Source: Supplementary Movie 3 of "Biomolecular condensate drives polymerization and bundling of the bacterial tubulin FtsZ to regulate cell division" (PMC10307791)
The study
The authors work on Myxococcus xanthus, a rod-shaped bacterium. FtsZ, a tubulin homolog that polymerizes with GTP, forms the ring that starts division; PomY helps place it. They study these proteins in living cells and, purified, in a cell-free assay.

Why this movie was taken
It belongs to the cell-free tests of PomY with FtsZ. There are no cells. Each sample holds 1 µM FtsZ labelled with Alexa 488 (A488-FtsZ, green), 4 µM PomY fused to mCherry (PomY-mCh, magenta), 2% PEG8000 (a crowding agent mimicking the crowded cell interior) and 0.5 mM GTP. Four recordings under these same conditions are shown, two large at left and two small at right; each has A488-FtsZ, PomY-mCh and overlay (white where both are bright). Confocal images close to the coverslip surface, gamma-corrected. Printed clocks run from 0.0 to 34.8 min; a recording that stops earlier turns black. Scale bars 5 µm.

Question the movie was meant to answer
Where are FtsZ and PomY relative to each other, and how do the structures containing them change in shape and arrangement over time?

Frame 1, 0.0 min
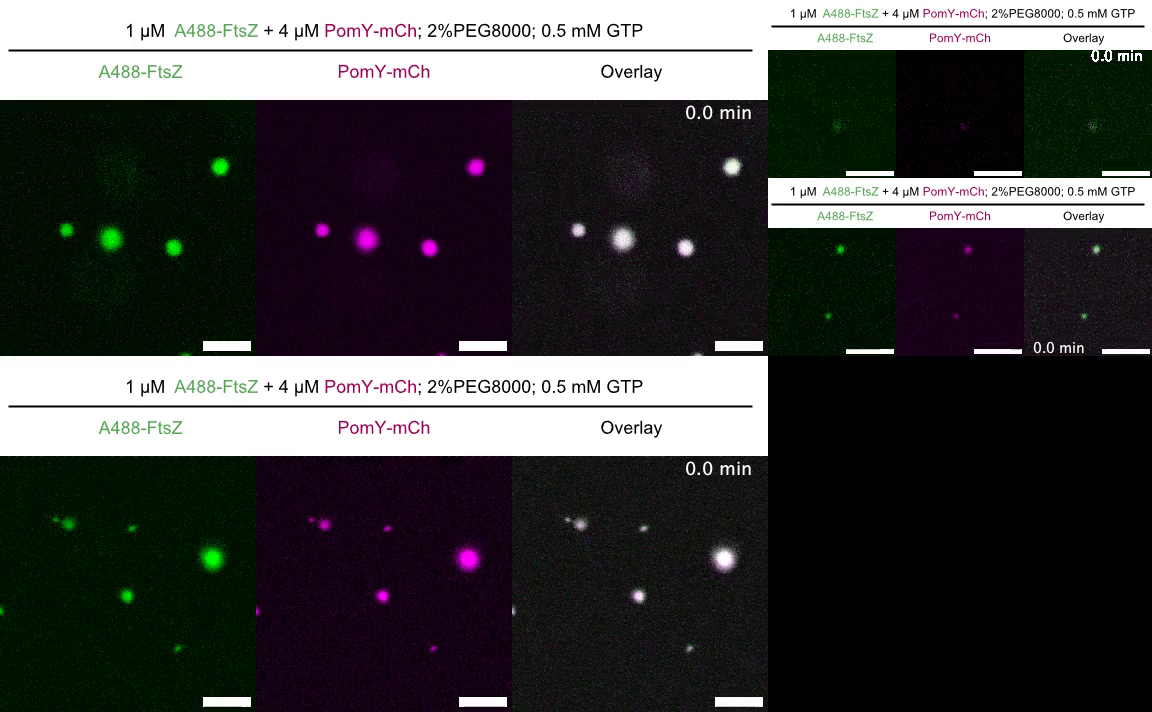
PomY has gathered into compact, rounded bodies and FtsZ is concentrated in the same bodies, leaving the solution around them dim in both channels. They are probably PomY-rich condensates, in which many weak contacts, helped by PEG crowding, separate a dense protein phase from a dilute one. The larger ones, about 1.5 to 2.5 µm across, have the smooth outline expected of a liquid under surface tension, although a still frame cannot prove fluidity. The smaller recordings begin with only one or two spots, too small for their shape to be judged.

From other work, GTP-bound FtsZ subunits join end to end into protofilaments, which can associate into bundles; GTP hydrolysis then destabilizes them, so subunits turn over. In M. xanthus, PomX, PomY and PomZ guide FtsZ to midcell. Concentrating FtsZ in a PomY condensate could favour filament nucleation there.

The assay asks whether PomY alone can do this, and whether growing filaments stay inside, reshape the condensate or extend out of it. No filaments or bundles are resolved yet: FtsZ fills the bodies fairly evenly, as monomers or filaments too short or dense to distinguish. The printed zero need not be the moment GTP was added.

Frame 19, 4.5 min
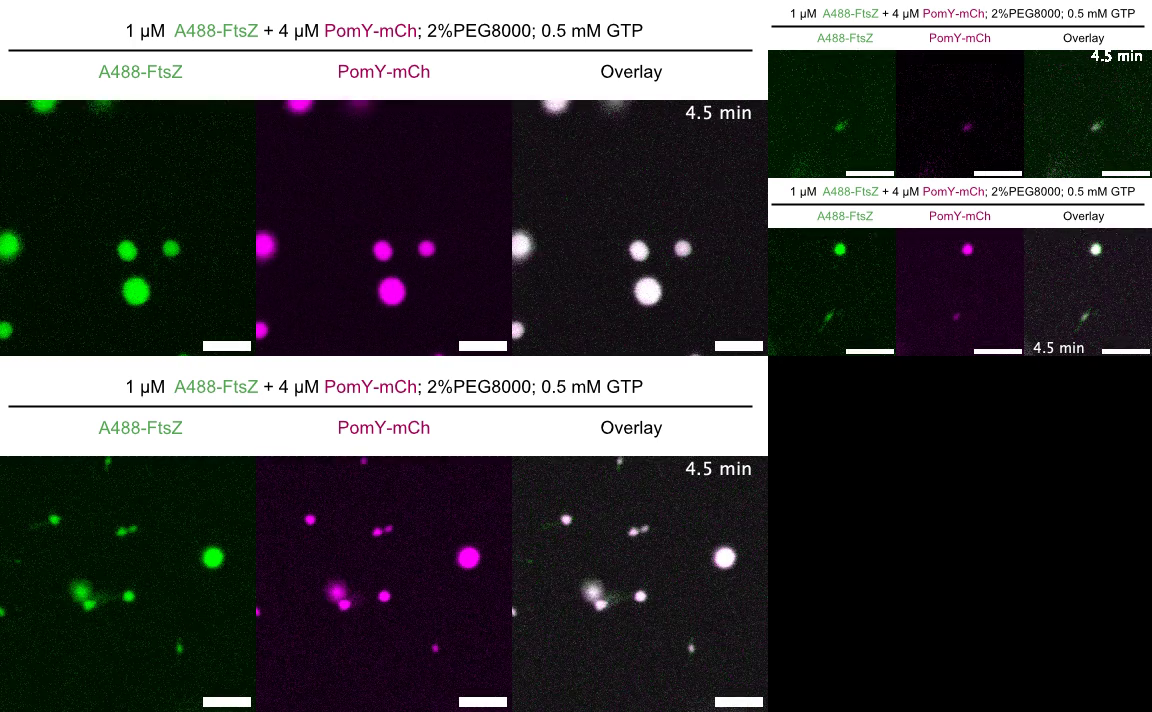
FtsZ has begun to polymerize into structures that outgrow the condensates. By 4.5 min one small body in the lower small recording has become a spindle between 2 and 3 µm long in the FtsZ channel, while PomY stays a compact spot about 1 µm across near its middle. The spot in the upper small recording has also lengthened slightly, and in the lower large recording faint FtsZ threads run out from several small condensates. Probably FtsZ concentrated by PomY nucleates GTP-bound filaments, which bundle and push past the boundary. Loose filaments landing on condensates could look similar, but the threads appear mainly next to PomY.

The condensates also show that they are liquid. The upper condensate in the lower small recording gains a partner at 2.8 min, stays two-lobed until 3.5 min and is nearly round by 4.2 min, so its growth is fusion followed by relaxation within about a minute. Larger condensates stay round and filled with both proteins, so surface tension may still contain or bend short filaments there. In the upper large recording most bodies drift in and out of focus, so their turnover is mainly motion.

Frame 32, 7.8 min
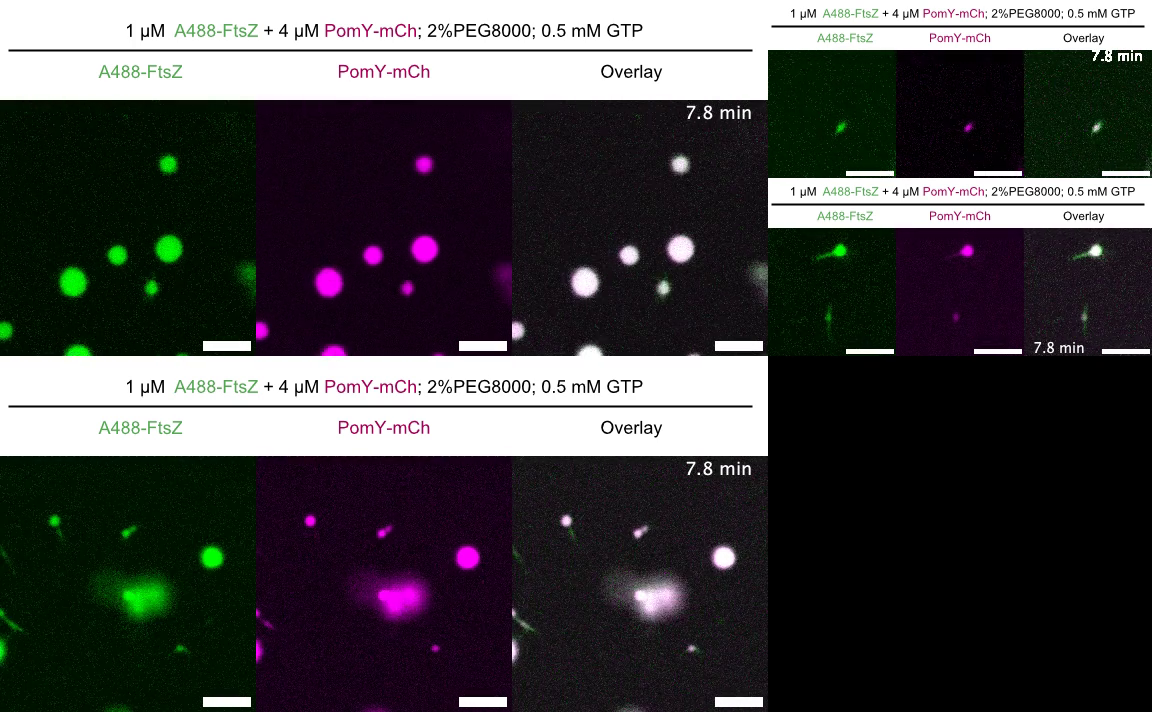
FtsZ filaments, probably bundled, now stay attached to condensates while extending beyond them. In the lower small recording the spindle has lengthened to roughly 3 µm and turned, with PomY still a central spot. The upper condensate there gains an FtsZ tail differently: a diffuse patch appears beside it within 15 seconds at 6.0 min, then sharpens by 7.0 min into a tapered tail about 2 µm long, with fainter PomY along it. Such an abrupt start suits a bundle swinging into focus or being captured at least as well as outgrowth.

In the lower large recording, an FtsZ thread swings widely around one small, nearly stationary condensate but keeps its base there, so its attachment is firm; the swinging is probably thermal motion or flow. At the left edge, thicker fibres carry PomY along part of their length, so PomY may also bind, and perhaps cross-link, filaments.

The condensates remain fluid. In the upper large recording an arriving body meets the small right-hand one, the pair is two-lobed at 5.2 min, and by 5.5 to 5.8 min it is round and 2.6 µm wide. Condensates there are tailless, but a large two-lobed body drifting into the lower recording briefly shows a projection containing both proteins at 7.5 min, so large size does not exclude filaments. Blur prevents judging fusion in the clump it joins.

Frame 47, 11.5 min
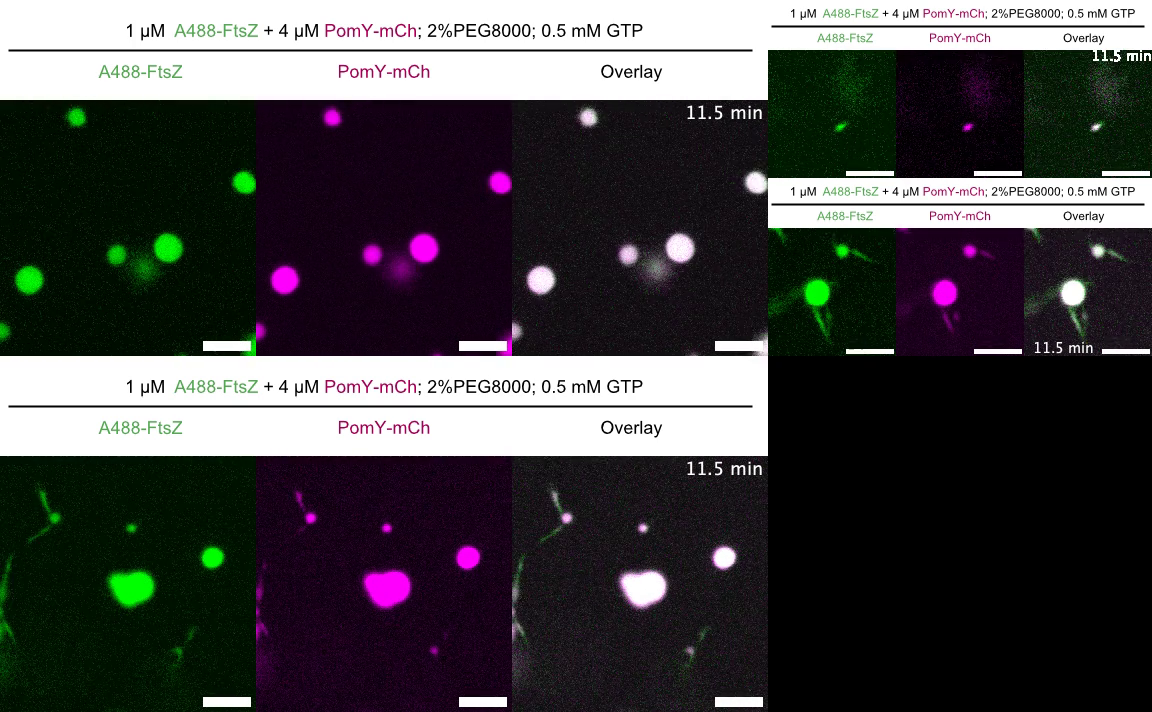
The condensates behave as viscous liquids: in the lower large recording, the touching bodies coalesce. Their lobes are distinct near 9 min, merge by about 10 min, and at 11.5 min form one body nearly 5 µm wide with a shallow notch. The fusions seen earlier between smaller condensates relaxed within about a minute, so this one is unusually slow to round. Its larger volume, or FtsZ filaments inside resisting flow, could explain that.

The small stationary condensate with the swinging thread now anchors two FtsZ bundles. The second appears nearby at 8.5 min, apparently detached, and joins by 9.0 min, so capture probably works alongside outgrowth. PomY becomes visible along its outer part by 11.5 min, which supports PomY binding to filaments and perhaps cross-linking them.

In the lower small recording, the upper condensate likewise gains a second, PomY-bearing tail that comes out of blur at 8.2 to 8.8 min, while its first tail is lost from view by 11 min. A large condensate comes into focus at 10.5 min carrying its own FtsZ bundle, with PomY along it, and that bundle lies against the older spindle, whose PomY spot stays separate. It arrived rather than grew there. Large condensates in the upper large recording remain round and tailless.

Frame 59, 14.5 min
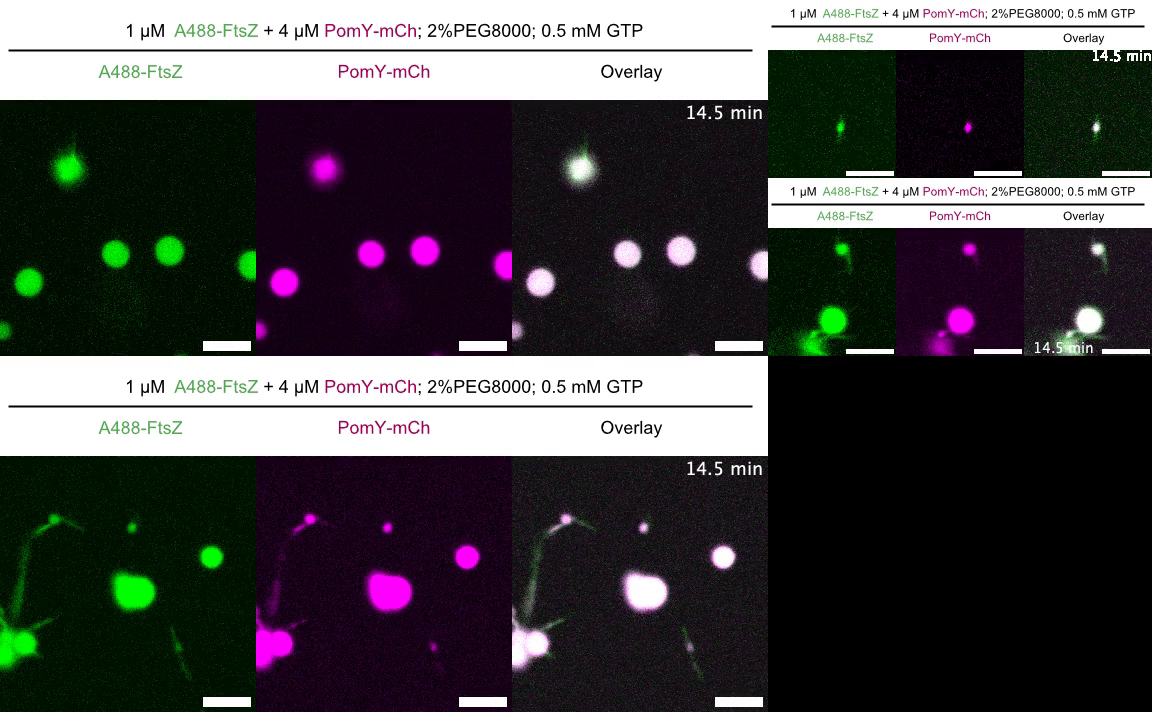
Condensates keep fusing, while FtsZ bundles begin to link them into a network. In the upper large recording, an arriving condensate meets the small central one; they form a dumbbell at 13.0 min and by 13.2 min are one nearly round body about 2.6 µm across. This liquid-like relaxation within about 15 seconds means the slow rounding noted earlier is not general: the larger merged body in the lower large recording is still lopsided. Its size, or more filaments inside, may explain the difference.

In that lower recording, filament-bearing condensates arrive at the left edge, and by 14.5 min a curved bundle roughly 10 µm long appears to run from them to the small anchored condensate. PomY lies along much of it, as expected if PomY binds and cross-links FtsZ, though overlap in projection could mimic a bridge.

A larger condensate drifting into the upper recording at 14.5 min carries a fine FtsZ projection, so size alone does not prevent outgrowth or capture.

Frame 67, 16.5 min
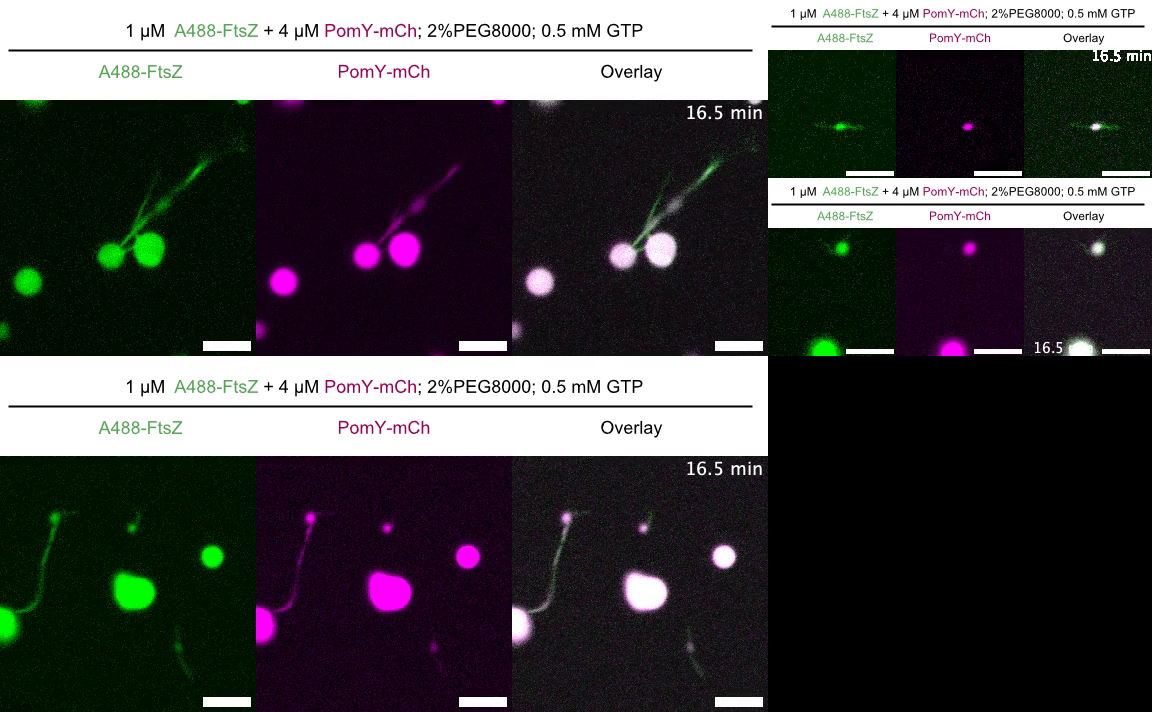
FtsZ bundles attach to condensates ready-made, and PomY spreads along them. In the upper large recording, a bundle first bridges the central pair at 15.2 to 15.5 min, mostly FtsZ with little PomY. By 16.2 min, bundles more than 10 µm long fan out from the left condensate. They appear too fast to have grown there, so they probably swung or drifted into focus and were captured. Once bridged, the pair draws closer: their gap, about 3.4 µm and slowly widening until 15.0 min, is near 1.2 µm at 16.5 min. Tension in the bundle could do this, although the right body is also shifted by a newcomer that touches it at 15.2 to 15.5 min and is absorbed into a slightly oval body by 16.5 min.

PomY forms elongated swellings along the thickest bundle. This suggests small condensates wetting the FtsZ filaments, their liquid stretched along the fibre, where PomY could hold filaments together.

In the lower large recording, the long PomY-coated bundle stays joined at both ends as the left-hand condensate moves nearly 2 µm toward the small anchored one, making chance overlap less likely. In the upper small recording, FtsZ arms now span over 5 µm, up from about 2.4 µm at 13.5 min, around a still central PomY spot. The spot does not move, so the arms have probably grown, though tilting into focus may contribute.

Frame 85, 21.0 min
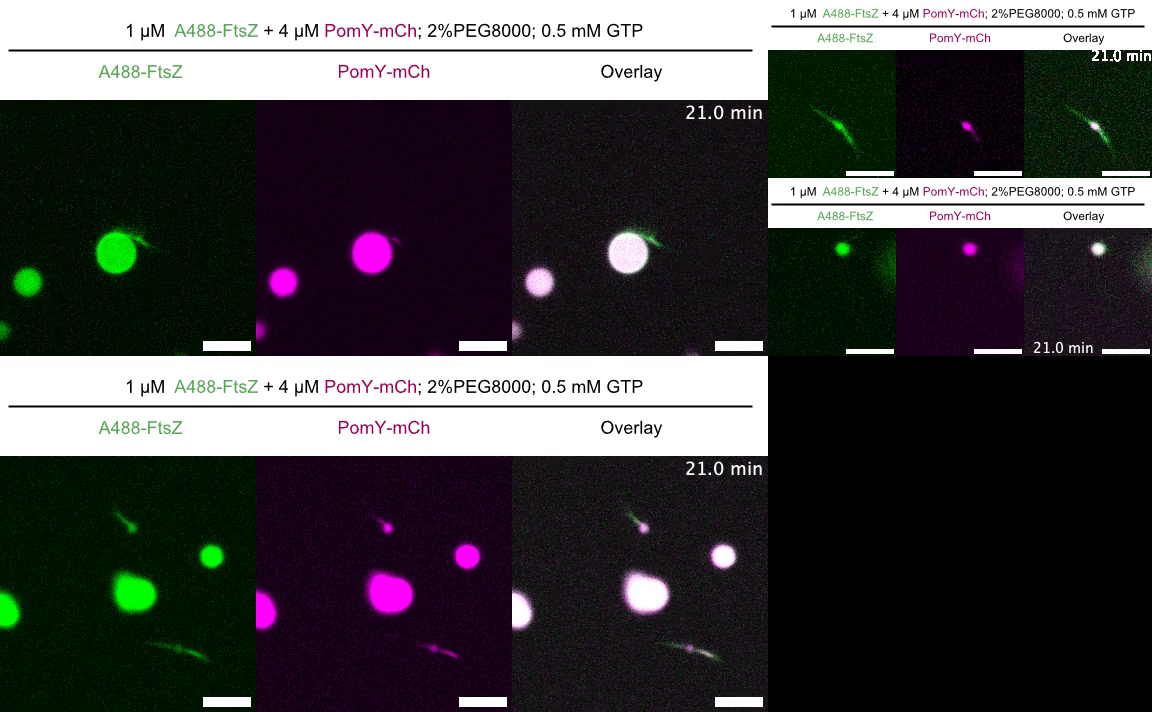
PomY condensates still fuse as liquids while FtsZ bundles join them into a moving, branched network. In the upper large recording the central pair, already drawn together along its bundle, becomes one teardrop-shaped body by 17.2 min, drawn out toward the attached fibre, and is a circle about 4 µm across by 18.8 min. The bundle fades as the body rounds, then at 19.2 to 20.2 min reappears as a triangular mesh linked to another condensate. PomY lies along the mesh, consistent with cross-linking. By 21.0 min only a short tuft remains; the rest probably left focus rather than depolymerized.

In the lower large recording the long bundle is a true bridge. The left-hand condensate keeps moving along it toward the small anchored one, about 3.4 µm in all from 15.0 to 18.0 min, and the bundle straightens. The small condensate then comes off its site: at 18.2 min it has jumped about 4 µm, still at the bundle's end, and both blur out of focus by 18.8 min. Tension, or simply loss of adhesion, could have freed it. The lopsided body barely rounds, so internal filaments or adhesion to glass may hold its shape.

Another small condensate, just above that body, stays put while its FtsZ tail lengthens from about 2 to 4 µm between 18.5 and 21.0 min, as expected of growth. In the two spindle-like bundles, PomY now extends from the central spot along one FtsZ arm, suggesting gradual spreading or wetting.

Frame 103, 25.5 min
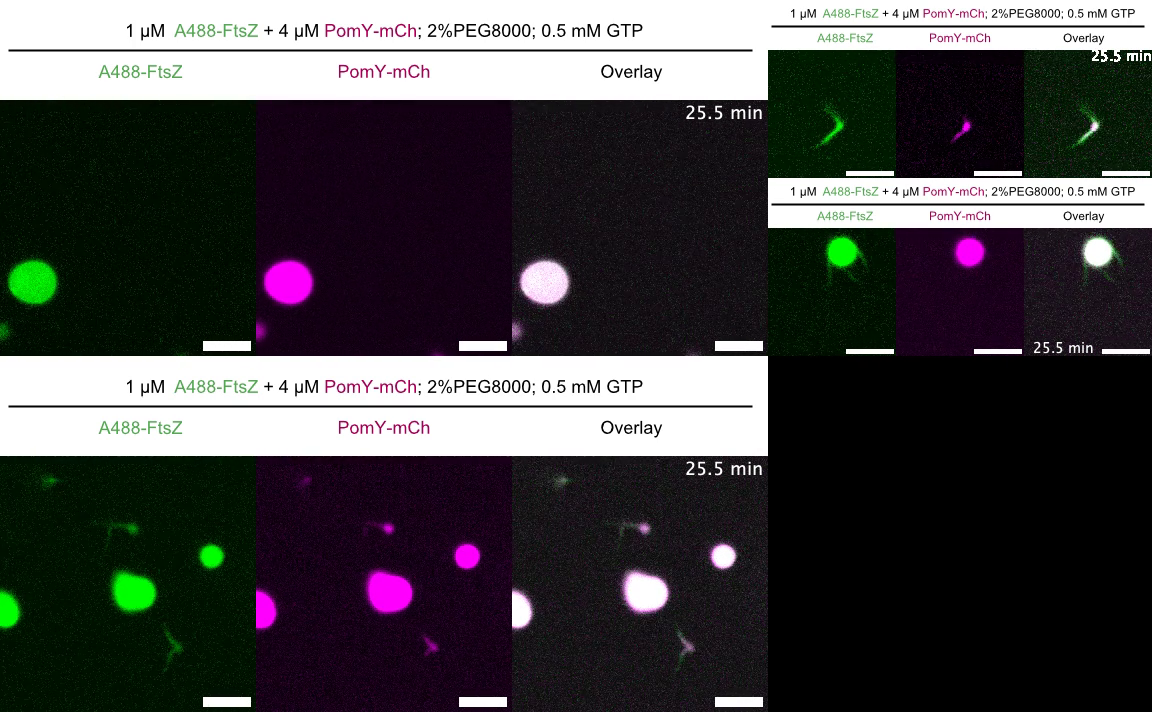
FtsZ bundles now physically couple PomY condensates before they fuse. In the upper large recording, the central and left condensates keep a constant gap of about 6.4 µm until 22.0 min. A PomY-coated bundle then spans the pair from 22.2 min, with PomY flaring into a cone where it meets the larger body, and the gap closes at 4 to 5 µm per minute until they touch by 23.8 min, the larger condensate doing most of the moving. They are a dumbbell at 24.0 min and almost a sphere at 25.5 min. Because motion starts only when the bundle connects them, drift is unlikely. PomY liquid wetting the fibre probably reels it in by capillary force, as condensates that wet microtubules hold them together in other work (PMC13308056), although FtsZ shortening or sliding could also close the gap. Rounding within about 1.5 min shows that even a body near 5 µm can relax, so size alone does not explain the still-lopsided one.

In the lower small recording, an arriving condensate absorbs the smaller one between 21.8 and 22.2 min; FtsZ filaments then splay from it with little PomY, perhaps captured or brought along.

The spindle above and the lower bundle in the lower large recording now look V-shaped, with PomY at the bend, suggesting that PomY forms a flexible joint between FtsZ arms.

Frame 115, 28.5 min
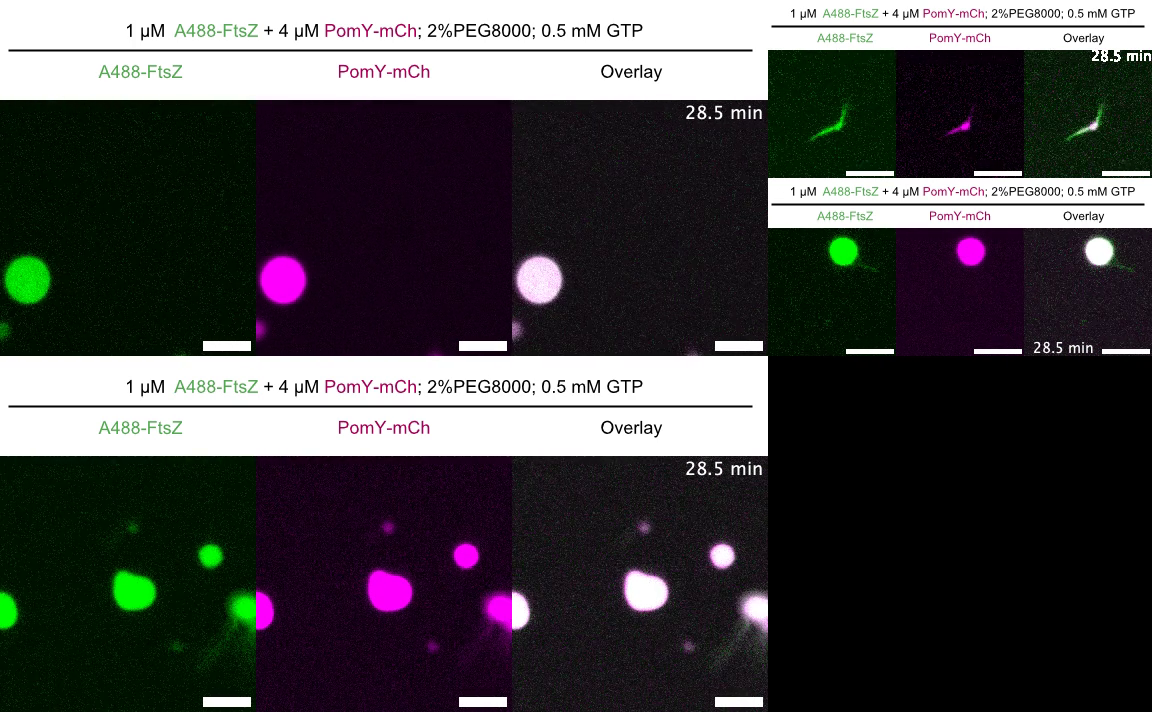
FtsZ bundles still radiate from PomY condensates, but some are becoming harder to see. In the lower small recording, the splayed FtsZ filaments draw together on one side at 26.2 to 27.2 min and are seen as a single thin strand by 27.8 to 28.5 min, while their condensate stays sharp and round. They may have merged into one bundle, swung out of focus, been drawn into the condensate, or begun to disassemble as GTP runs down; the frames cannot separate these. In the lower large recording, both anchored bundles fade from about 26.5 min. Their PomY spots dim by a similar fraction, so vertical movement is more likely than selective FtsZ loss.

A large condensate descends into focus there at 27.5 to 28.0 min, already carrying a fan of FtsZ bundles with weaker PomY along them, so assembled bundles persist elsewhere. Short FtsZ threads also pass through focus in both large recordings at 26.8 to 28.0 min, apart from any condensate in view. Some carry faint PomY and others scarcely any, so bundles can exist with very little PomY on them.

In the upper small recording, the V-shaped bundle changes its angle and opens by 28.5 min, with PomY still brightest at the bend, supporting a flexible joint. The lopsided condensate keeps its shape, consistent with internal resistance or pinning.

